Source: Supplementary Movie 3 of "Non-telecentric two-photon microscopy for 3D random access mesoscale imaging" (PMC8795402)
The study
The authors modify the laser path of a standard two-photon microscope so that a diverging beam enters the objective (non-telecentric, nTC), aiming to enlarge the field of view, and test it in zebrafish, mice and fruit flies.

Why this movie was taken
It compares configurations on one sample, a live 7-day-old zebrafish larva with sparse, random expression of the calcium indicator GCaMP6f (HuC:GCaMP6f; brighter when calcium rises) in upper spinal cord neurons, including a cell body and synapses. Full-field UV flashes were given; the movie is a mean over flashes. Five panels, imaged consecutively, not simultaneously; left to right: standard diffraction-limited (DL), nTC1 1.2 mm, nTC1 1.8 mm, nTC2 2.5 mm, nTC2 3.5 mm. The mm values are each configuration's full field of view, not panel width. The related figure gives 64 × 64 pixels at 7.81 Hz; playback is 8× real time. No clock or scale bar is visible in the frames checked; flash times and any background subtraction are not stated.

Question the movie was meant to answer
How do signals from the same neurons, and their changes over time around the UV flash, compare across the five configurations?

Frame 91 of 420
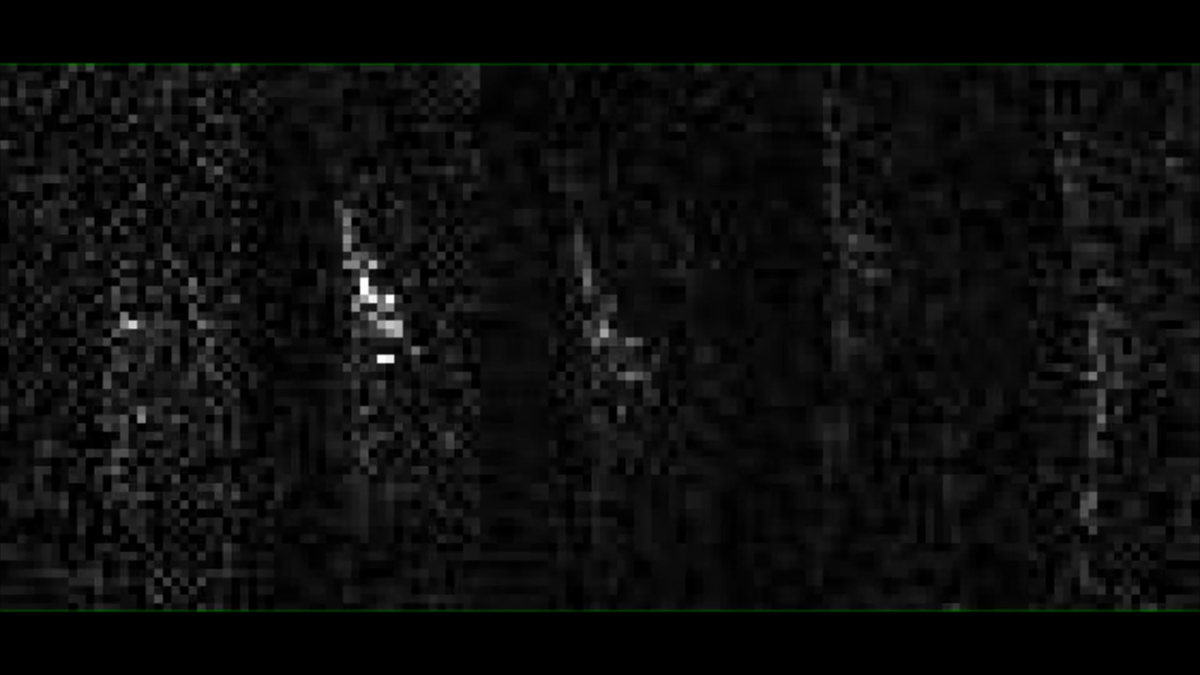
The subject is a sparse set of neurons in the upper spinal cord of a live zebrafish larva, where motor circuits receive descending commands from the brain. In other work, larval spinal neurons respond to brief UV and other short-wavelength flashes but not to red (PMC7694941), probably because the retina or deep-brain photoreceptors drive brainstem neurons that project to the cord. Spikes and synaptic input open calcium channels; calcium then binds GCaMP6f, which brightens quickly and fades as calcium is cleared. Averaging over UV flashes keeps activity locked to the stimulus and dilutes spontaneous firing. The title card says the average is looped five times, so any later repeat is a replay, not a new response.

The average opens with these neurons already bright. GCaMP6f is clearest in nTC1 1.2 mm, as a thin slanting trail, probably a neurite, leading to a cluster of bright spots that could be synapses or parts of the cell body. nTC1 1.8 mm shows a similar, dimmer arrangement; the nTC2 settings show faint elongated traces, and DL two small spots above its noise. Because the panels were recorded consecutively, these differences may reflect the sampled volume, signal level or changed activity. One frame cannot separate resting fluorescence from an evoked calcium rise.

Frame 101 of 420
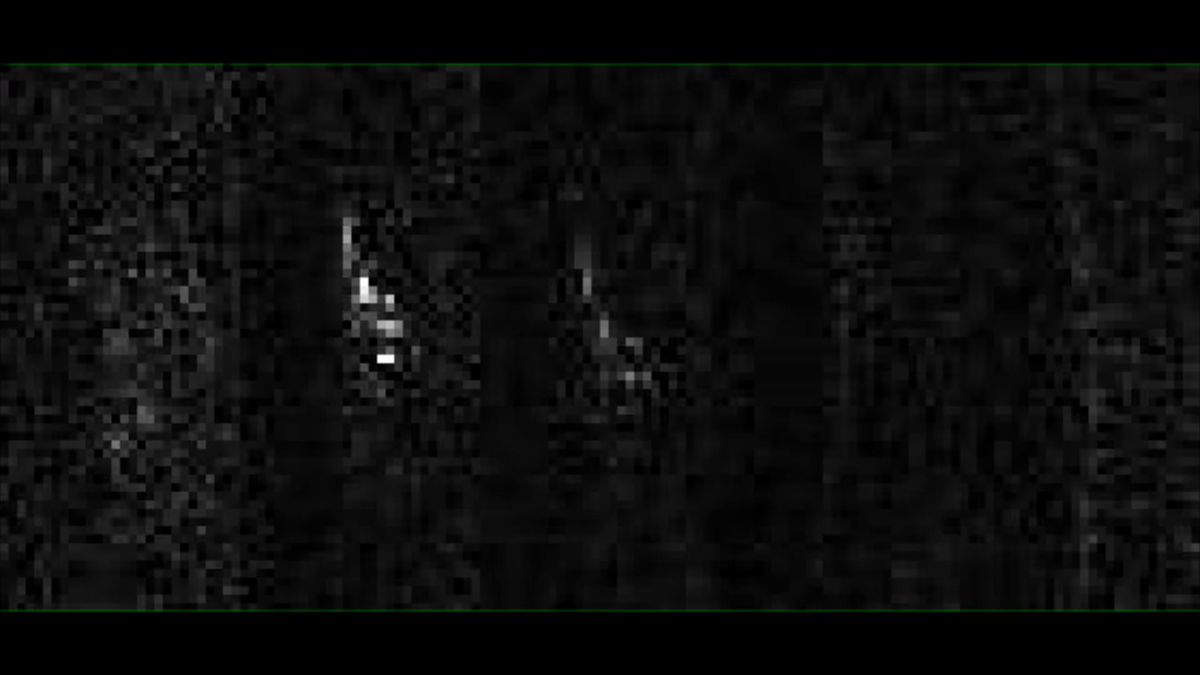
These neurons hold raised calcium for most of this interval and only begin to lose it, which fits influx that keeps pace with clearance and then eases. In nTC1 1.2 mm, GCaMP6f along the neurite and cluster first gains about a tenth over three movie frames, then slips to about a tenth below its starting level. Some of its brightest spots sit at display white, so a modest fall there could be hidden.

Two DL spots brighten together at first and then drop, the upper one into the noise within a couple of movie frames while the lower flickers on. Their joint rise and fall makes them real neuronal structures. The nTC2 2.5 mm trace fades steadily toward background; the 3.5 mm trace rises slightly and then fades, but its line remains. In nTC1 1.8 mm the neurite and one cluster spot dip and recover.

The different timing could reflect different sampled processes or activity that changed between recordings. The fading resembles the tail of a flash response, but nothing here yet shows when the flash came.

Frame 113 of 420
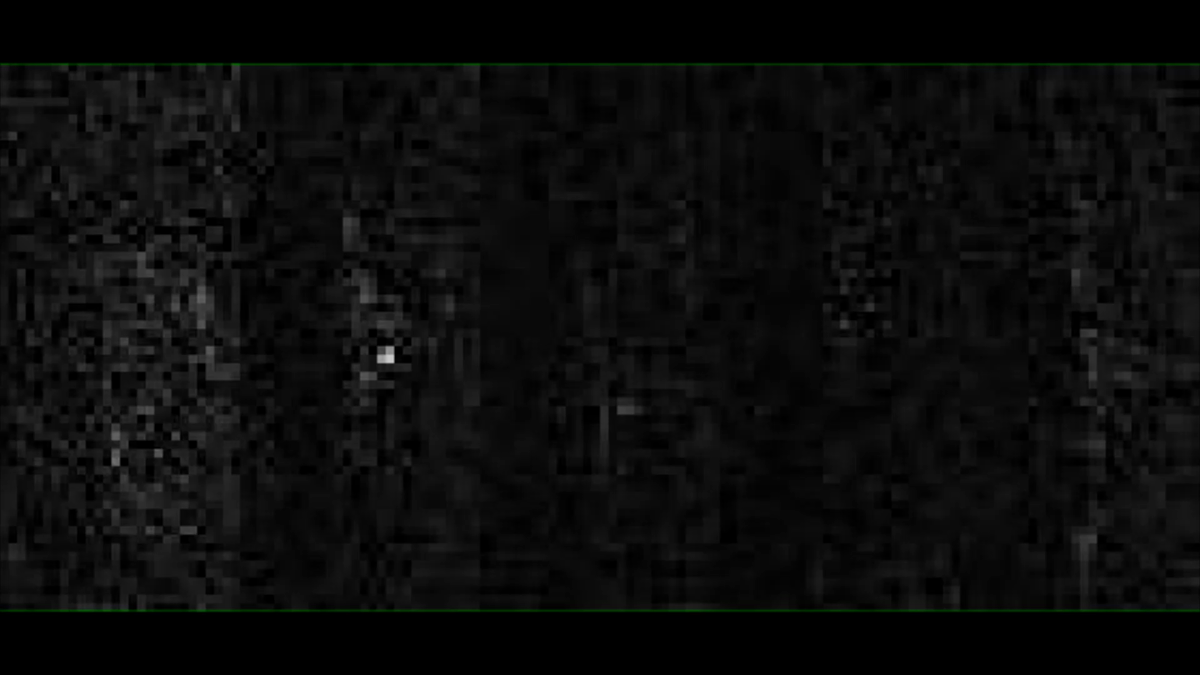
Calcium is returning toward baseline in these neurons as pumps and exchangers clear it and GCaMP6f releases it. In nTC1 1.2 mm the neurite and the upper and middle cluster dim nearly in parallel, to about a quarter of their raised level, with the neurite and upper spot only slightly ahead. The lowest spot stays bright longest and weakens only late; it may have held more calcium, cleared it more slowly (as a cell body can, with less membrane per volume), or carry high resting fluorescence.

In nTC1 1.8 mm the matching neurite and cluster fall sooner, with a half-time of about four movie frames against about eight. A dim start alone would not shorten a half-time, so briefer activity in that recording or non-linear display may contribute. Similar decay in two separately recorded averages favours a shared flash-locked response over random drift, if both are aligned to the flash.

The nTC2 3.5 mm trace flickers along a faint persistent line, while 2.5 mm stays near background. The lower DL spot recurs without a clear trend, so neither configuration gives a readable decay in this interval.

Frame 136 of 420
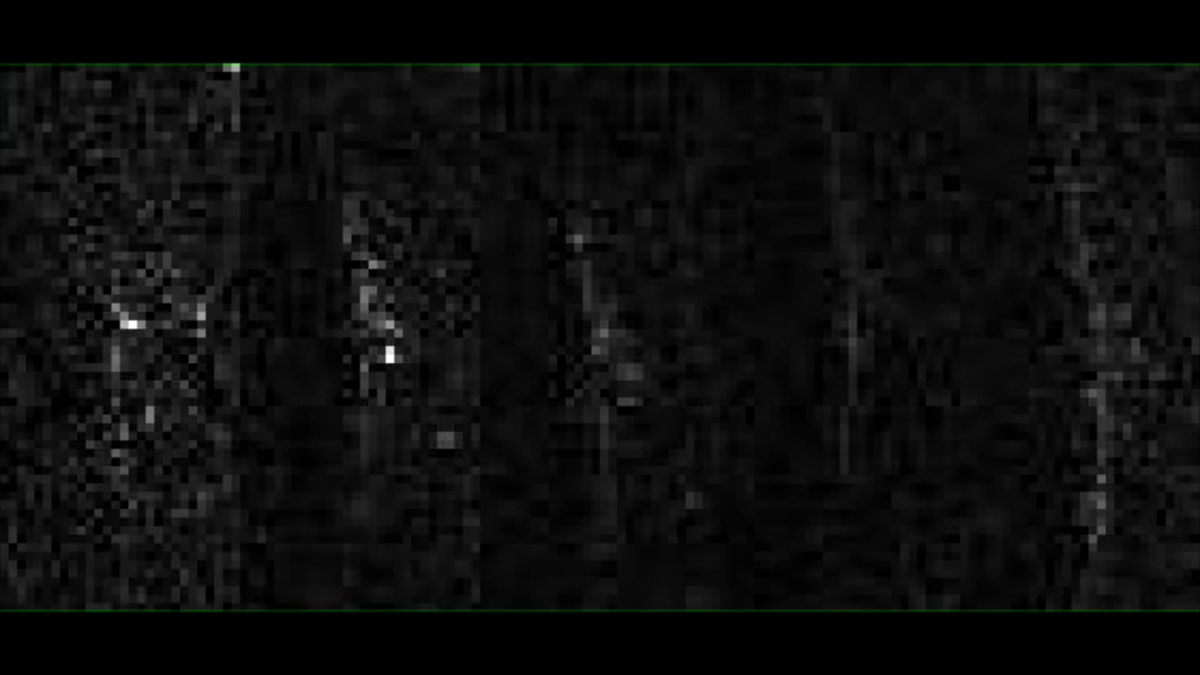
These neurons enter a round of calcium influx at the end of this interval, and this is the best candidate for the UV-evoked response. For most of it they stay quiet, with the nTC1 1.2 mm neurite and cluster sinking to background. Then GCaMP6f rises in a single movie frame along the neurites in all four nTC panels and at the upper DL spot, with a weaker gain at the lower one. Both nTC1 settings also gain a separate spot beyond the cluster, perhaps another process or synapse.

An abrupt rise after a slow fall fits channels opening quickly and calcium being cleared gradually; in the larval brain UV light gives almost only On-responses (PMC7955152). Because the panels were recorded consecutively, their shared onset points to alignment with the flash, and its confinement to the structures argues against UV leakage. Video compression refreshes the picture here, but the refreshes earlier in this interval restored nothing.

The lowest nTC1 1.2 mm site never disappears, so high resting fluorescence is likely there. Its light slides about one row toward the cluster during the quiet and starts back as the others brighten. Local movement or two neighbouring structures could do this.

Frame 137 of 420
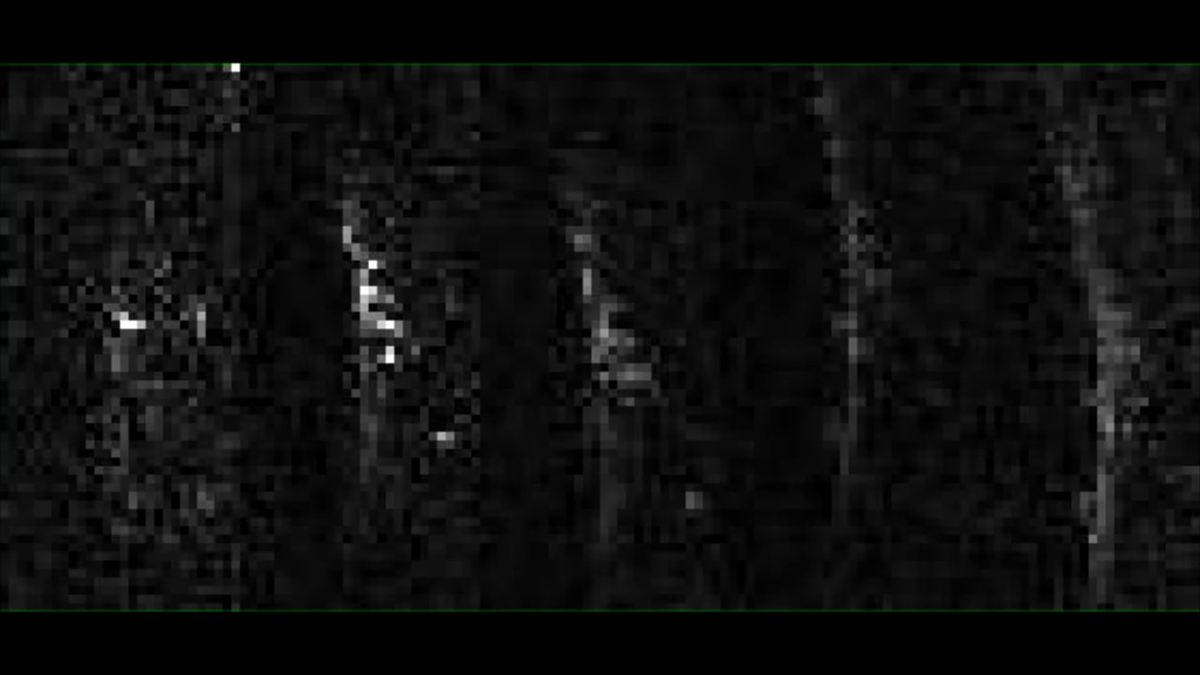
Calcium influx is still outpacing clearance in these neurons, so the rise that began in the last interval continues. In nTC1 1.2 mm, GCaMP6f nearly doubles along the neurite and across the cluster, and several dim sites become bright together. Near-simultaneous gain along the process fits spikes or shared synaptic drive opening calcium channels at many sites, rather than calcium diffusing slowly from one.

The other nTC recordings gain in similar proportion: the nTC1 1.8 mm neurite and cluster and both nTC2 traces each grow about one and a half to two times brighter, although their absolute steps are smaller. The larger nTC2 volumes may also merge processes from several depths into longer lines. The upper DL spot gains about a quarter while the lower one slips, so that recording is already closer to its maximum. The lowest nTC1 1.2 mm spot hardly changes, consistent with a bright baseline.

Such a proportional gain in five separately recorded averages is hard to explain by compression and supports one flash-locked response.

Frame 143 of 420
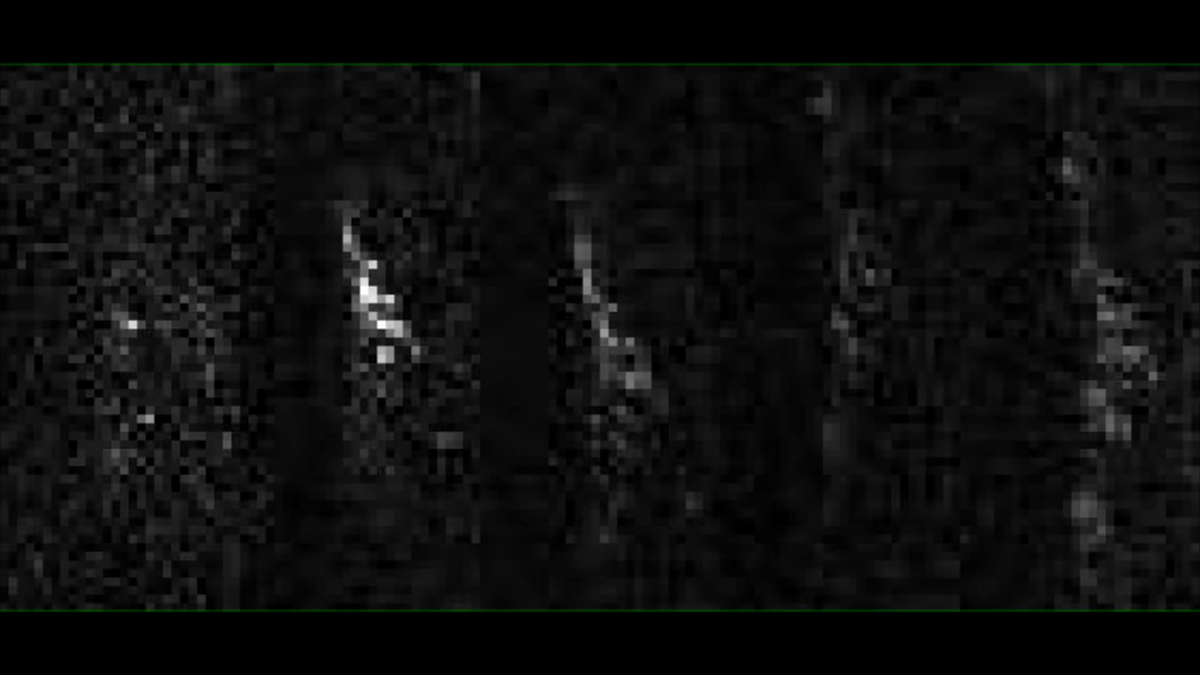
The evoked rise peaks here, and the neurons then separate into faster and slower compartments. GCaMP6f tops out within a frame or two in DL, nTC1 1.8 mm and both nTC2 traces and then sags. In nTC1 1.2 mm the neurite and cluster instead level off and stay bright, so influx and clearance are probably near balance there, although several saturated spots could hide a true peak.

The separate spot beyond the cluster loses about 60% of its gain in both nTC1 settings. Over the same frames the cluster loses nothing in 1.2 mm and about a fifth in 1.8 mm, where the neurite loses about a third. The same ranking in two separate recordings suggests a real local difference: perhaps a small bouton or thin process that clears calcium quickly, or another neuron that fires more briefly. A faint process below the cluster fades too.

The nTC2 2.5 mm trace falls by about half, while the 3.5 mm trace breaks into patches but remains. In DL the upper site weakens while a lower one climbs and holds, so responses there are not all synchronous. The sustained signal rules out a compression refresh as the main cause of the onset.

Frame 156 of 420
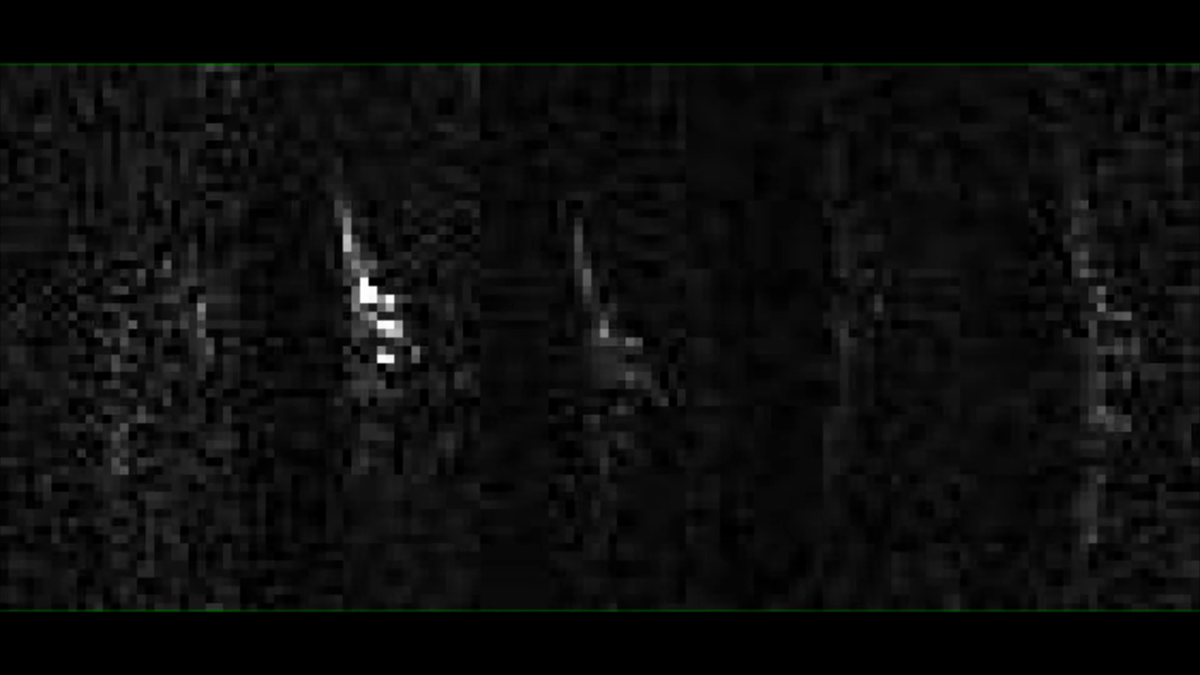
The neurons sustain their response in every configuration for about half of this interval before calcium starts to fall. In nTC1 1.2 mm, GCaMP6f climbs again along the neurite and cluster to its maximum, with more spots at display white; because the mostly unsaturated neurite gains about half as much again, this second rise is real. nTC1 1.8 mm recovers from its sag and holds, and the nTC2 3.5 mm trace returns to its first peak. The nTC2 2.5 mm trace and the upper DL spot hold at reduced levels. Renewed or continuing drive probably keeps channels open.

The decline then starts together. By the end, nTC1 1.2 mm keeps most of its gain, 1.8 mm and 3.5 mm about half, and DL and 2.5 mm about a fifth; the upper DL spot fades last. The raised phase lasts about 14 movie frames, or 1.8 s if each is one scan and nearly 4 s if the file plays at 30 frames per second at the stated 8×. Either is longer than one spike usually produces, favouring repeated firing, prolonged synaptic drive or slow clearance.

The lowest cluster spot brightens to display white, so calcium probably rises there too, on a bright baseline.

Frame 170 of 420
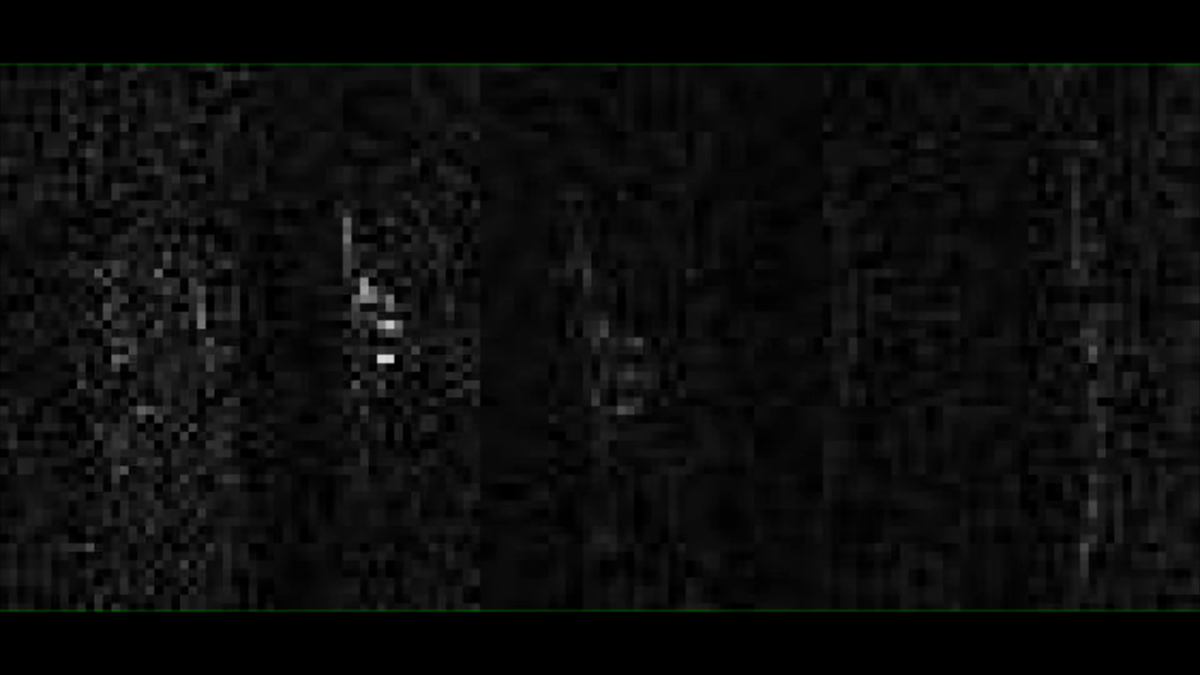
The average ends and restarts at the beginning of this interval, so the sudden changes there are a splice and not a new burst of firing. DL and nTC2 2.5 mm step up while nTC1 1.2 mm and nTC2 3.5 mm step down, and the picture then matches the opening frames of the movie. The two DL spots that seem to return, and the brighter 2.5 mm trace, are the opening state of the average.

Both sides of the splice show active neurons, so one response may be cut across it: the averaged window would then start late in a flash response, pass through rest, and meet the next onset. A companion light-flash movie from the same study is built this way.

Within the replayed opening, calcium stays high in the nTC1 1.2 mm cluster until about five movie frames before the end, when the upper and middle sites and the neurite dim together. Activity is probably easing so that pumps and exchangers outpace influx. The nTC1 1.8 mm neurite and lower cluster recover midway and then sink over the same late frames. DL spots drop abruptly midway, and both nTC2 traces fade, with a faint 3.5 mm line left. None of this counts as independent repetition.

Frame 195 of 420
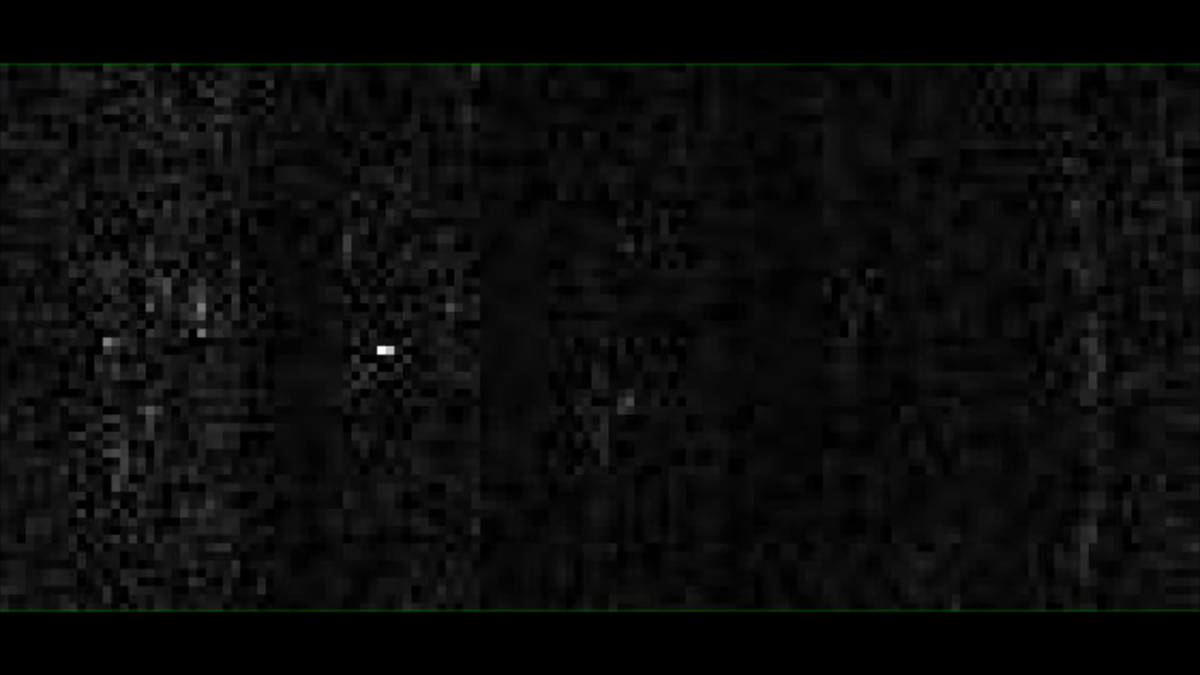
Calcium clearance now dominates in most of the neurons sampled by nTC1 1.2 mm, as pumps and exchangers finish the decay that began in the last interval. GCaMP6f in the neurite and the upper and middle cluster falls from about half its raised level to near background, leaving essentially one lower site. The decay half-time is about eight movie frames: 1.1 s if each is one scan, about 2 s if the file plays at 30 frames per second at the stated 8×. That is slower than GCaMP6f alone, whose dendritic signals after a short spike burst halve in roughly 0.3 s (PMC5138832), so firing probably tapers off.

The lowest site dips to grey while its light spreads over two rows, then returns to white about one row nearer the upper cluster. The middle site fades in place over the same frames, so the tissue does not move as one; local displacement, or a fading site beside a resting one, fits better than new influx.

The nTC1 1.8 mm neurite also fades while a small lower-cluster spot remains, supporting a local difference in baseline. DL spots and the nTC2 traces flicker without a shared response. These frames replay the earlier decay.

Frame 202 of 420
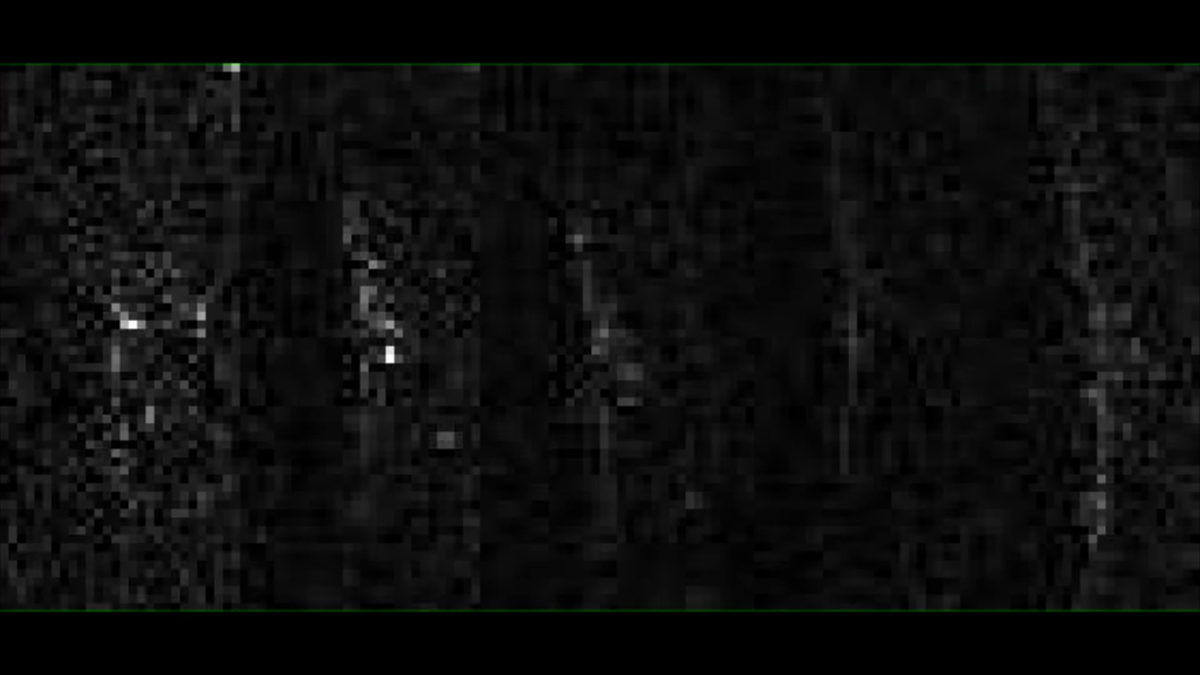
The evoked onset returns at the very end, as a replay; until then most neurons stay near baseline. In nTC1 1.2 mm the lowest site only flickers, fitting resting fluorescence. GCaMP6f then appears in a single movie frame along the neurite and cluster in both nTC1 settings, at a separate spot beyond each cluster, along both nTC2 traces and at the DL spots.

This frame matches the earlier onset 66 movie frames before, down to its noise, so it is the same averaged response shown again and not a second flash. The jump also lies well inside the averaged sequence, not at the splice where it restarts, so the neurons themselves go from rest to activity here. Channels opening across these processes after the flash would do that. Compression refreshes during the quiet bring nothing back, which argues against refresh as the cause.

The lowest nTC1 1.2 mm site changes shape in the same frame as part of its light moves back away from the cluster, so its shift is tied to the response; local displacement or a neighbouring responsive site remain possible.

